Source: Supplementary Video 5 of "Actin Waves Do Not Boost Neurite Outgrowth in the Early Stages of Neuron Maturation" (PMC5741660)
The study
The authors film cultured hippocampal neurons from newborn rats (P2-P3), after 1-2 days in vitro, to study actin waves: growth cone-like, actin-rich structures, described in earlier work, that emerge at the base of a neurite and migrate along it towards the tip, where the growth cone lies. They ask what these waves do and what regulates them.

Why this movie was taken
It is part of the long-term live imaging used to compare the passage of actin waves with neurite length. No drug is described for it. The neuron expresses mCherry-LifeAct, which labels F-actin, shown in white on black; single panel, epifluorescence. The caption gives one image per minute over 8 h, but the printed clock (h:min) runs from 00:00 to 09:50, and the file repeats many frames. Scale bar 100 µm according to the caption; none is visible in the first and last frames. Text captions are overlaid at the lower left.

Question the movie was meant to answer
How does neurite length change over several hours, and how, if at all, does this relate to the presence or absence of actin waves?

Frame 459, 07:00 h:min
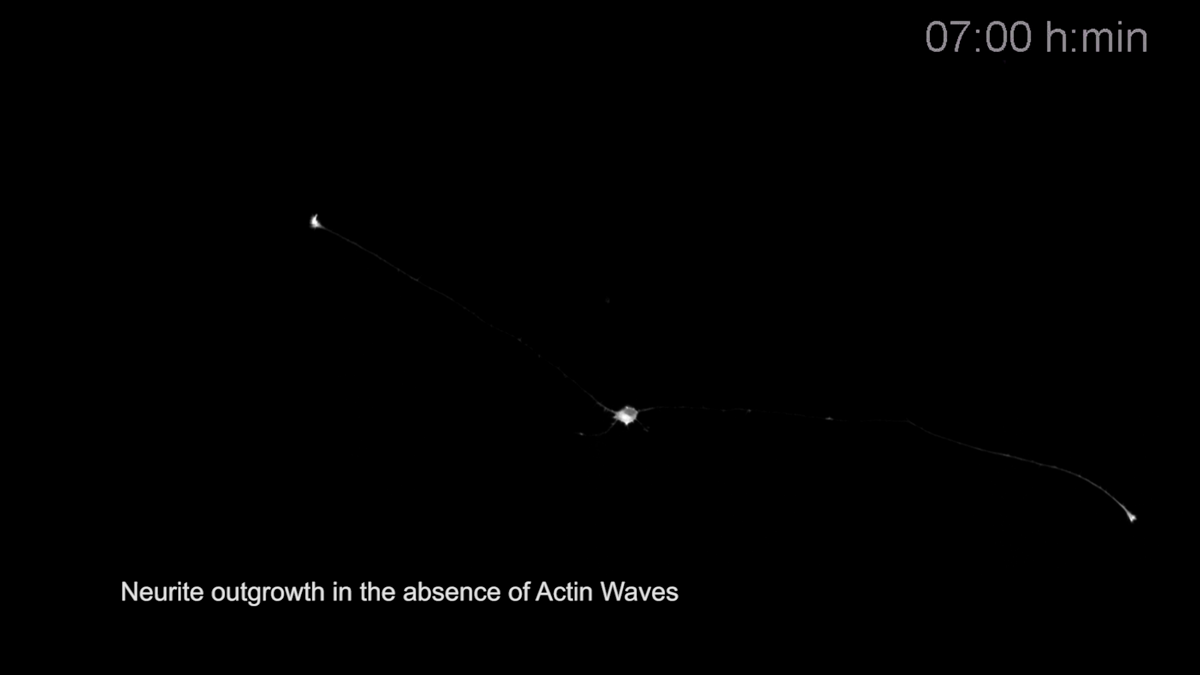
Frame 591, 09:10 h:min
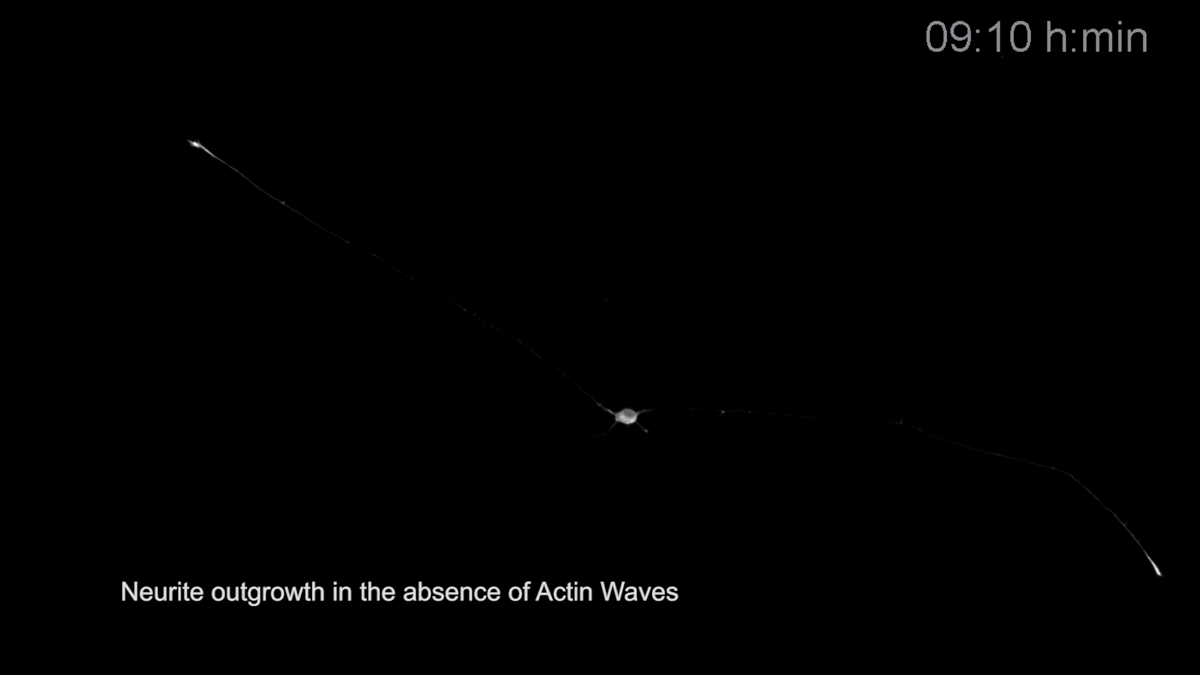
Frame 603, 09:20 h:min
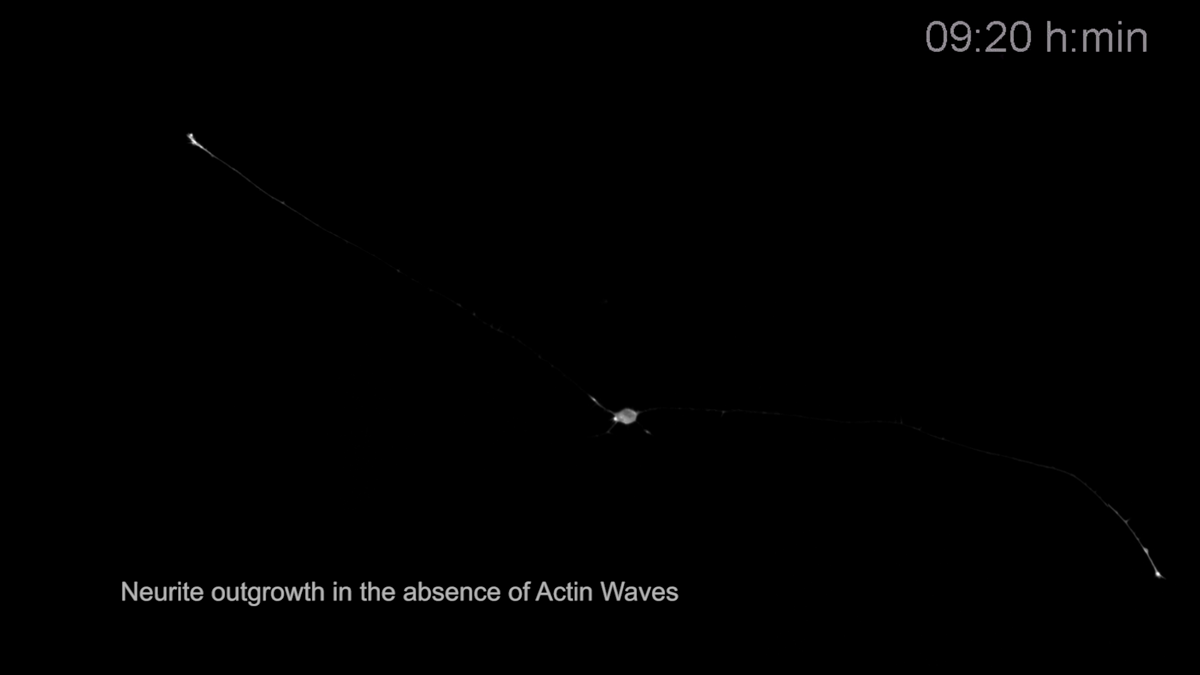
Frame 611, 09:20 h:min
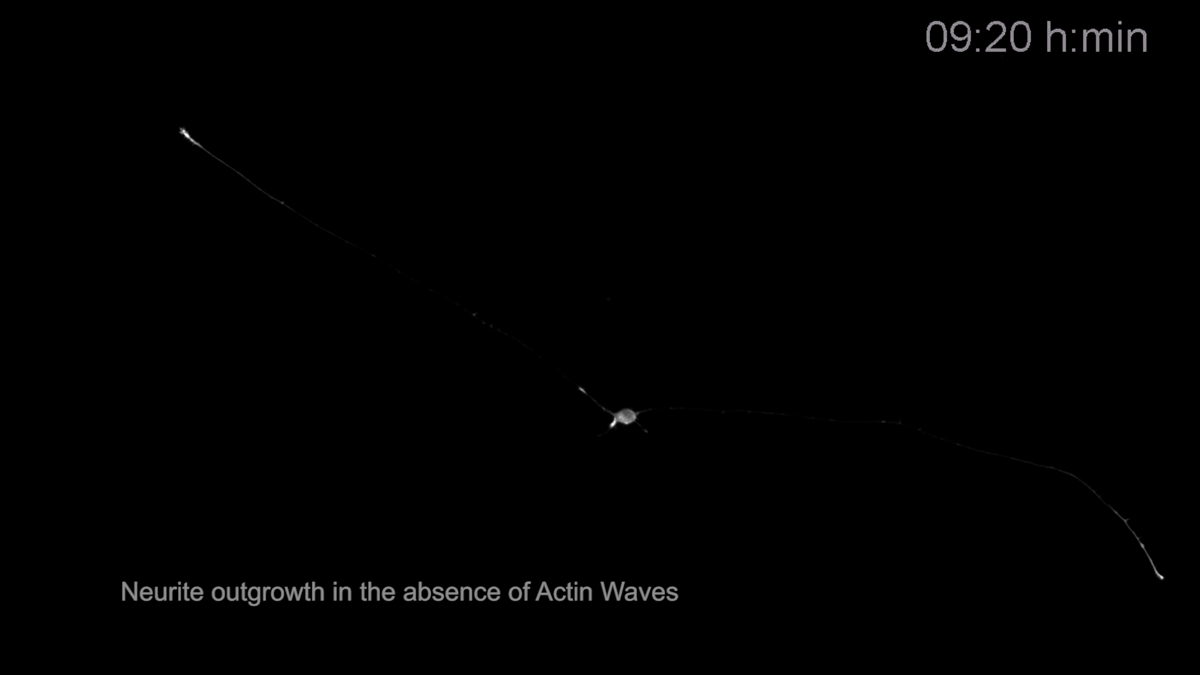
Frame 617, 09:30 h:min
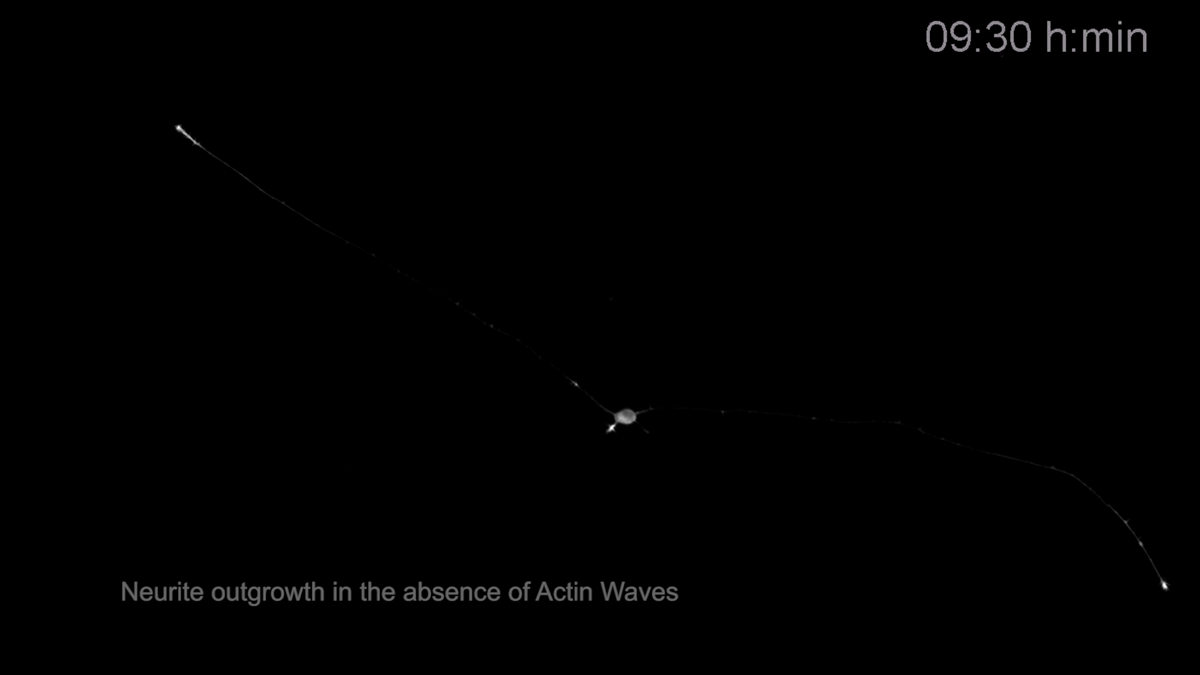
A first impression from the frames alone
Travelling actin waves stop or stall at F-actin spots that were on the shaft beforehand. Seen: the wave on the longest neurite fades by about 09:00 at a small stationary spot. A spot is visible at nearly the same distance from the soma at about 06:00-07:10, before the wave set out. On the younger neurite, the patch shows no clear advance at frames 621-623, then moves on, weakens and splits. It pauses close to where a fixed spot was seen repeatedly from about 04:20 to 07:20. Inference: stationary actin sites may act as barriers, sinks or docking points that absorb or split waves, for example by competing for nucleators or by adhering. This would help explain why waves die before the tips, which the background does not address. Only two events are seen, and positions are read by eye from small panels.

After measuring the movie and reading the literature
One actin wave ends at spot; others pass
In one neuron, one of ten traced actin waves clearly stopped on an actin spot already present on its neurite, but later waves crossed that spot without slowing, and across 33 crossings and 10 stopping points there was no sign beyond chance that such spots hold waves up.

What speaks against the finding comes first. The claim that earlier actin spots stop or stall waves needs endpoints to cluster on spots and waves to slow there. Neither was found. Three of 10 endpoints lie within 3 px of an earlier spot, against 2.0 expected (p=0.33). Over 33 crossings in one neuron, mean relative dwell is 1.05 against a null of 1.01 +/- 0.04 (p=0.12), in a test that recovers injected stalls of 4-6 frames but mostly misses 2-frame ones. Ten endpoints cannot exclude a modest preference. The molecular test (adhesion, endosome or nucleator markers) cannot be run on one channel.

What is seen: stationary F-actin spots on both neurites are real, many last for hours, and some bear filopodia. One of ten traced waves clearly ends on one. It reaches the 98 px spot, present since about frame 360, at frame 579, stays about 16 min, and has faded by about 605. Two later waves cross that spot without slowing. The reader's second event is not a stall: the patch crosses the 72 px spot at 1.10 times local dwell, then fades 15 px further on.

The likeliest account is that waves lose actin signal with distance and end at varied places, some on spots by chance. All 9 measured uncensored waves had lost half their peak signal before ending, and higher peak goes with longer reach (Spearman 0.69, p=0.04, n=9). This is correlation. It is also incomplete: one wave ran 60 px while as weak as the first wave was at its arrest.

I therefore tested whether spots hold only weak waves. Seven weak crossings from three waves average 1.27 against 1.07 (p=0.08), falling to 1.12 without one slow crossing at 269 px; dwell does not correlate with mass (rho -0.15, p=0.39). Capture of weak waves stays possible but unproven.

Other movies are mixed. In Video 2 two fronts end near a fixed filopodium-bearing site, confounded by a bend, focus and a branch. In Video 3 transit across a fixed line takes the same 4-5 frames per 20 px as elsewhere. In Video 1 waves fade where no spot is visible.

The paper plots this neurite's waves ending short of the tip (Figure 3B) without discussing stopping places; Figures 1-3 and Supplementary Figures 3-4 mark no spots. The nearest paper opened, PMC6168249, shows actin blobs stalling at future branch sites in fly dendrites. What would be new is a single arrest, too little to establish an effect.

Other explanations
1) Spots capture or delay only weak waves. For: R1 arrives with mass about 1,000 and stops, whereas R3 and R4 (about 2,200 and 2,600) pass; weak-wave crossings are slightly slow (7 crossings, 1.27 v 1.07, p=0.08). Against: not significant, split chosen afterwards, driven by one crossing (1.12 without it); dwell does not correlate with mass (rho -0.15, p=0.39, n=33); L4 and L2 at comparable mass passed spots at 299, 329, 104 and 131 px. About 15%.
2) Spots are general barriers or sinks. Against: 33 crossings without mean slowing in a test that detects 4-6 frame stalls; endpoints at chance. About 4%. Pauses of about 2 frames would be missed, and 10 endpoints cannot exclude a modest preference.
3) Local geometry (bend, calibre, adhesion) sets stopping places. For: the Video 2 site is at a bend. Against: waves on one neurite of the main movie end at different places. Calibre and adhesion not measurable here. About 9%.
4) Artefact (drift, repeated frames, contrast steps). Against: spots stay fixed while waves move, no adjacent kept frames are identical, spots bear filopodia. About 2% for event 1; the brief no-advance in event 2 is within tracking noise.

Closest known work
Nearest, PMC6168249 (relevant passages opened): travelling actin blobs in fly sensory dendrites stall at sites where branches then form; 24% of prelocalised blobs led to a branch. Same: a moving F-actin packet stops at a shaft site. Differs: blobs, not growth cone-like waves; the site is a future branch point, not an earlier actin spot. Left as new: only 1 clear arrest of a neuronal actin wave on an earlier spot.
PMC4805541 (passages opened): waves stalled by jasplakinolide; no native stopping sites in the passages found.
PMC5372798 (passages opened): neurite width sets wave production; nothing found on stopping at spots.
PMC13538037 (passages opened): induced retrograde waves dissipate on reaching a CK-666-treated region; not spots.
PMC12457675 (opened, keyword search had no match).
PMC6669925 (abstract only): F-actin patches in dendrites position lysosomes.

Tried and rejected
Tests the claim needs: (a) endpoints v earlier spots, run, at chance; (b) slowing at spots with null and injected-stall control, run, no mean effect; (c) slowing of weak waves only, run, p=0.08 and driven by one crossing; (d) repeat in other movies, run on Videos 1-3, mixed; (e) adhesion, endosome or nucleator markers, cannot be run (single channel). Checks.
Rejected: general barrier; stall in event 2. My own first reading, that fading alone decides where a wave ends, was narrowed because L4 travelled at least 60 px at the low mass R1 had at arrest. Spot brightening after event 1 is not clearly wave-specific: the same spot reaches a 90th percentile of 308 at frames 635-665 with no anterograde wave there (a fast retrograde streak crosses about then). Videos 4 (membrane dye) and 6 (drug) not opened.

